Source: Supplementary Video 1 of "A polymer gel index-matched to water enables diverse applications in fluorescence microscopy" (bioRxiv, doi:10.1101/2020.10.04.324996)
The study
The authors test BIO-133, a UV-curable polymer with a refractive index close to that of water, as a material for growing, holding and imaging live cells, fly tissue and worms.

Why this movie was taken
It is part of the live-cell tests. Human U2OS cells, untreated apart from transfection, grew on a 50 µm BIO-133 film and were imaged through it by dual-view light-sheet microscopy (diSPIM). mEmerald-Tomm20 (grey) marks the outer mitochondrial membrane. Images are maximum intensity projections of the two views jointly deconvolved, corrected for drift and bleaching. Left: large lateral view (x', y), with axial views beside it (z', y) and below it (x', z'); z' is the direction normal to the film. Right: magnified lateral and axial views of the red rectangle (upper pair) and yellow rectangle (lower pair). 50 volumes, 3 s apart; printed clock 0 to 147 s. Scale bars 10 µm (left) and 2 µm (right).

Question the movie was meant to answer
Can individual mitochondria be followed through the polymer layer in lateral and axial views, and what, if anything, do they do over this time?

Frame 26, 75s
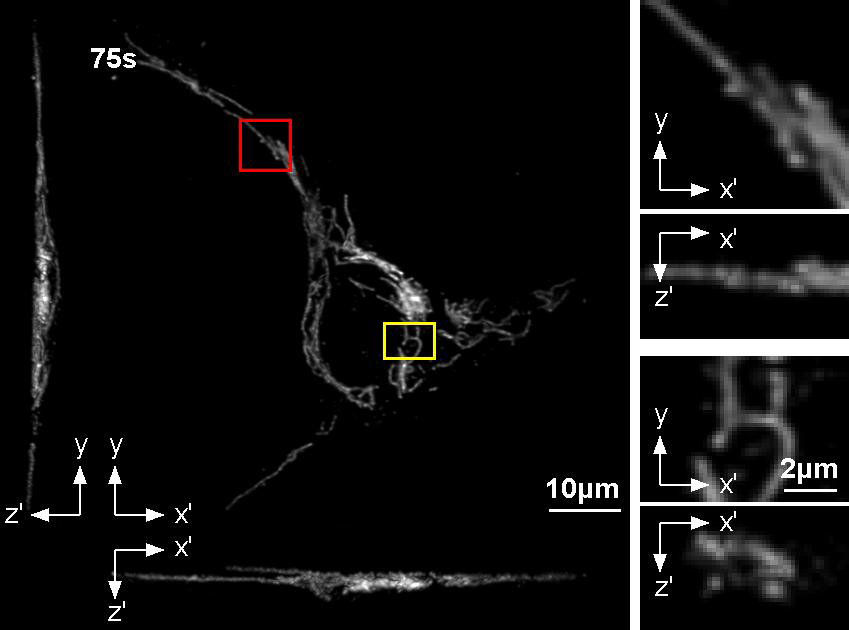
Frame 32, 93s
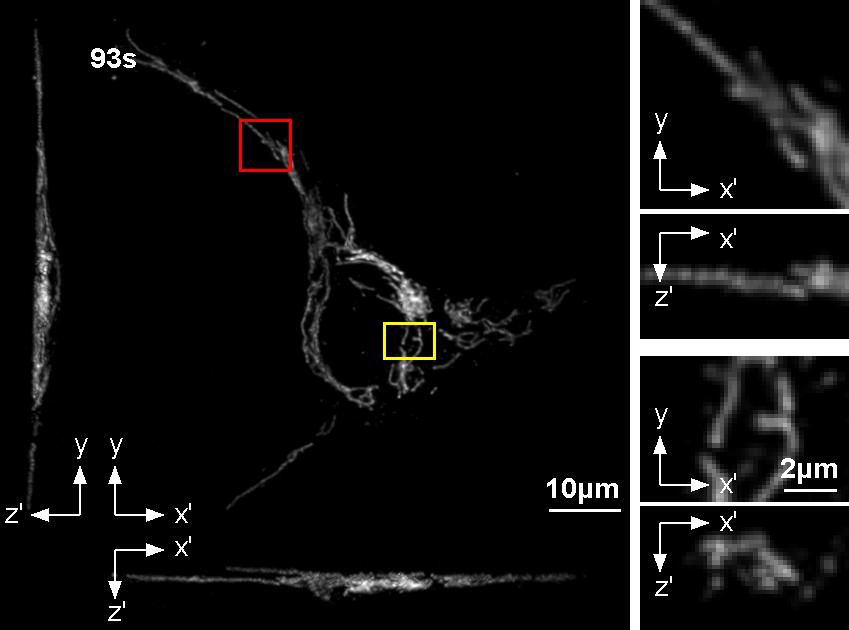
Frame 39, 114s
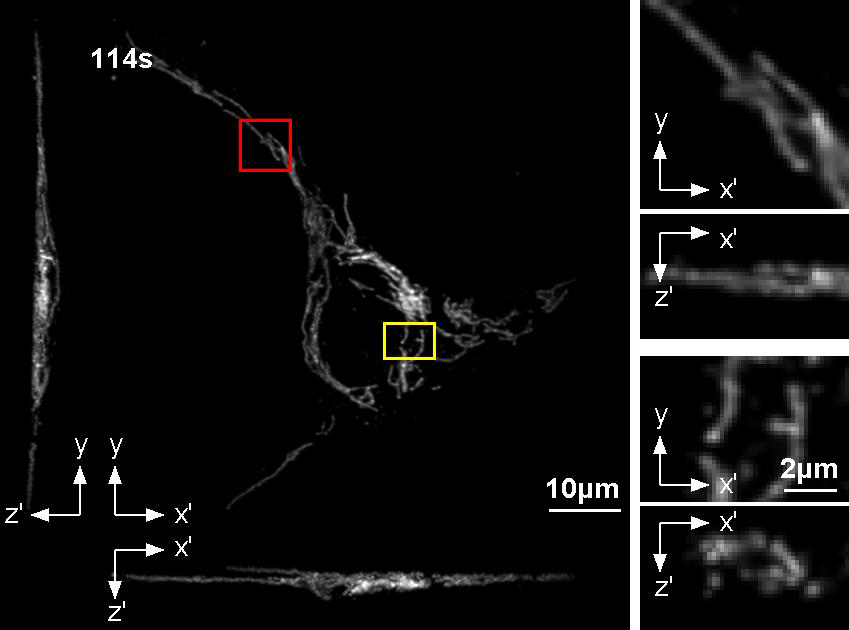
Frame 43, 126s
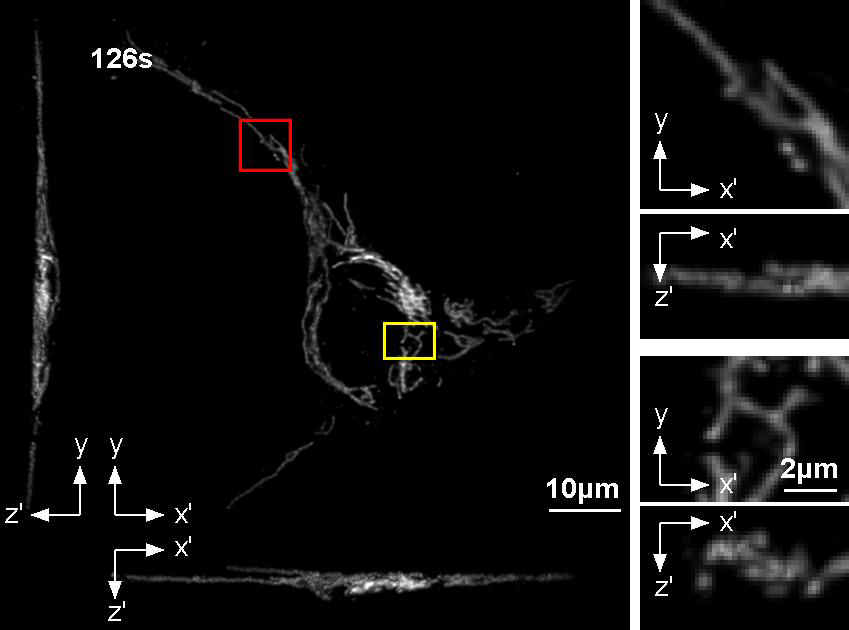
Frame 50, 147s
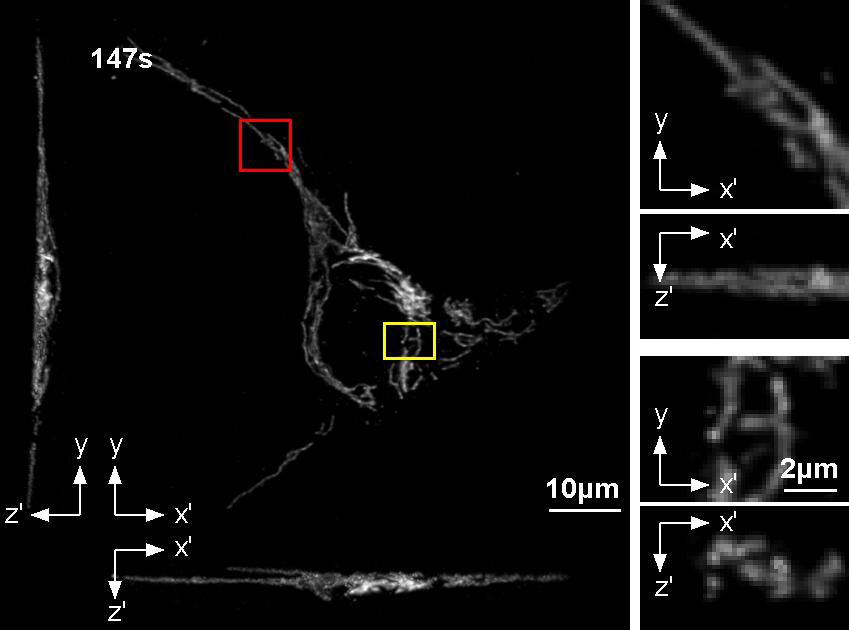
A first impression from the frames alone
The bridge breaks, stays open for more than 20 s, reconnects, then fades again, possibly at a shifting contact point. Seen: link signal falls to background at frame 32, stays there to frame 39, is rejoined by frames 42-43 and drops again from frame 47. Seen by eye, not measured: the contact lay roughly 1 µm from the left-hand tubule's free tip before the break, roughly 1.4-1.5 µm from it at frames 43-45, and again nearer 1 µm at frames 48-50. Inference: if this shift is real, one fixed tether or permanently marked fission site is less likely, and a stub tip that re-docks or slides along its partner is more likely. Known from other work: transient 'kiss-and-run' mitochondrial contacts and fusions occur. Tomm20 cannot show which kind this is.

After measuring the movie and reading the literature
A mitochondrial bridge breaks, rejoins, then loosens
In one untreated human cell (one event) a short mitochondrial bridge parts from its neighbour for about 20 to 25 seconds, grows back to the same stretch of the neighbour, and partly loosens again; whether it rejoins at a different point cannot be established from this movie.

First, what failed or could not be run. The shifting contact point, the most interesting part of the lead, did not survive a tilt test. Tracing in raw 3D volumes and any test of membrane fusion are impossible from this movie. Everything below is one event in one cell.

Two mitochondria beside the nucleus are joined by a short cross-bridge, a branch of the right-hand tubule that meets the left-hand one a little over 1 µm from its tip. The bridge does break. Its weakest point is 70-106 grey levels at frames 1-14 and 35-66 at frames 15-31, so it thinned well before parting. It is 7 at frame 32, 0 at frames 33-38, then climbs through 2, 19, 34 and 57 to 64-71 at frames 43-46. In all 50 frames the neighbouring tubules stay above 57 and 49, and the view is steady. The gap lasts about 20-25 s. About half of inset pixels are clipped to black, so a very thin thread is not fully excluded, but the freed stub shortens to about 0.9 µm and regrows to about 2 µm on rejoining. The second loss is only partial, 38 falling to 23 at frames 47-50.

The contact seemed to move from 1.24 to 1.67 µm from the tip. But before the break the same measure already follows the tilt of the bridge (r = 0.88), and tilt alone predicts 1.57 µm. By the least-cost path, 4 of 31 earlier frames already lie as far out. One flank measure still separates the periods (0 of 31 overlap, 1.25 against 1.52 µm), though tilt also inflates it; another overlaps in 2 of 31. A real shift of up to about 0.3 µm is possible, and no shift is equally allowed. So a fixed contact site is not ruled out, and sliding is not shown.

Seen: parting, regrowth, renewed close contact, partial loosening. Untested: whether the membranes fused, and what drove it; an outer-membrane label cannot separate touching from fusing at this resolution.

Fig. 2d shows this bridge at 0, 87 and 96 s as 'fission' and stops there; Supplementary Fig. 4 is only a mounting drawing. The rejoining is not mentioned in the passages read. Fission followed by fusion within tens of seconds is already known and was the commonest paired pattern in HeLa cells; tip-to-middle fusion dominates in U-2 OS cells. What remains new is a finer record of one such event, and a note that the published 'fission' example is reversed within about half a minute. Videos 3 and 9 gave no fair test of repetition.

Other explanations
(1) Touching and undocking only, never fused at the second contact: For: easy, partial second loss; link already weak at 15-31. Against: brightness regained to 0.58-0.87 with a kinked left tubule. 55%; for the whole movie 35%. (2) Hidden continuous neck at 32-39: For: about half of pixels clipped to black. Against: 1 of 1 stub shortens with a blunt bright end and swings away. 10%. (3) Bridge merely crossing at another depth at 42-46: For: bridge-column signal at x 116-124 lies deeper than at 25-31, though another tubule overlaps there. Against: lateral junction brightness and kink. 15%. (4) Apparent contact shift is mostly bridge tilt, at roughly the same site (a fixed site is then allowed): For: r = 0.88 and predicted 1.57 of the 1.67 µm; 4 of 31 earlier frames already as far by the path method. Against: flank method at 0.45 µm has 0 of 31 overlap. 65%; the rest is real shift (25%) or stretch of the end piece (10%). (5) Motion between the two views making the gap: could dim single frames, not a sharp 6-8 volume gap. 3%.

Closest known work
Nearest, PMC3359327 (opened): fission followed by fusion ('run and kiss') is the commonest paired pattern in HeLa cells (0.41), with an example parting at 45 s and re-fusing at 60 s. Same: parting and rejoining within tens of seconds. Differs: 15-20 s sampling, 2D. Left as new: only a finer 3 s record of one such event, with the stub shortening and regrowing. PMC9725753 (opened): U-2 OS cells, 63 of 85 fusions tip-to-middle, and fission and fusion recur at the same ER-defined nodes (citing Abrisch 2020, not opened); this movie does not contradict fixed nodes. PMC3486901 (opened): tip-to-side fission and fusion as dominant reactions. PMC7478960 (opened): thin tubules extend, retract and fuse. PMC10998583 (opened): tubules disconnect at the body junction or retract. PMC4929004 (abstract only): mitofusin docking before fusion.

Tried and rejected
Went against my first reading: (a) the 0.4 µm contact shift is largely predicted by bridge tilt; (b) 4 of 31 pre-break frames overlap the later positions by the path method; (c) flank method at 0.34 µm overlaps in 2 of 31 and is unstable; (d) the apparent creep while attached (1.40 to 1.75 µm, frames 41-46) is not kept, since the line method follows tilt (slope 0.34-0.50 then); (e) return at 48-50 not agreed by methods. Also: drift, bleaching, focus as causes of the gap rejected; axial inset at 42-46 undecided; contact positions computed during the open gap are meaningless and unused; no usable repeat in Videos 3 and 9. Cannot be run here: 3D tracing in raw volumes, matrix exchange, Drp1 or Mfn2 imaging.

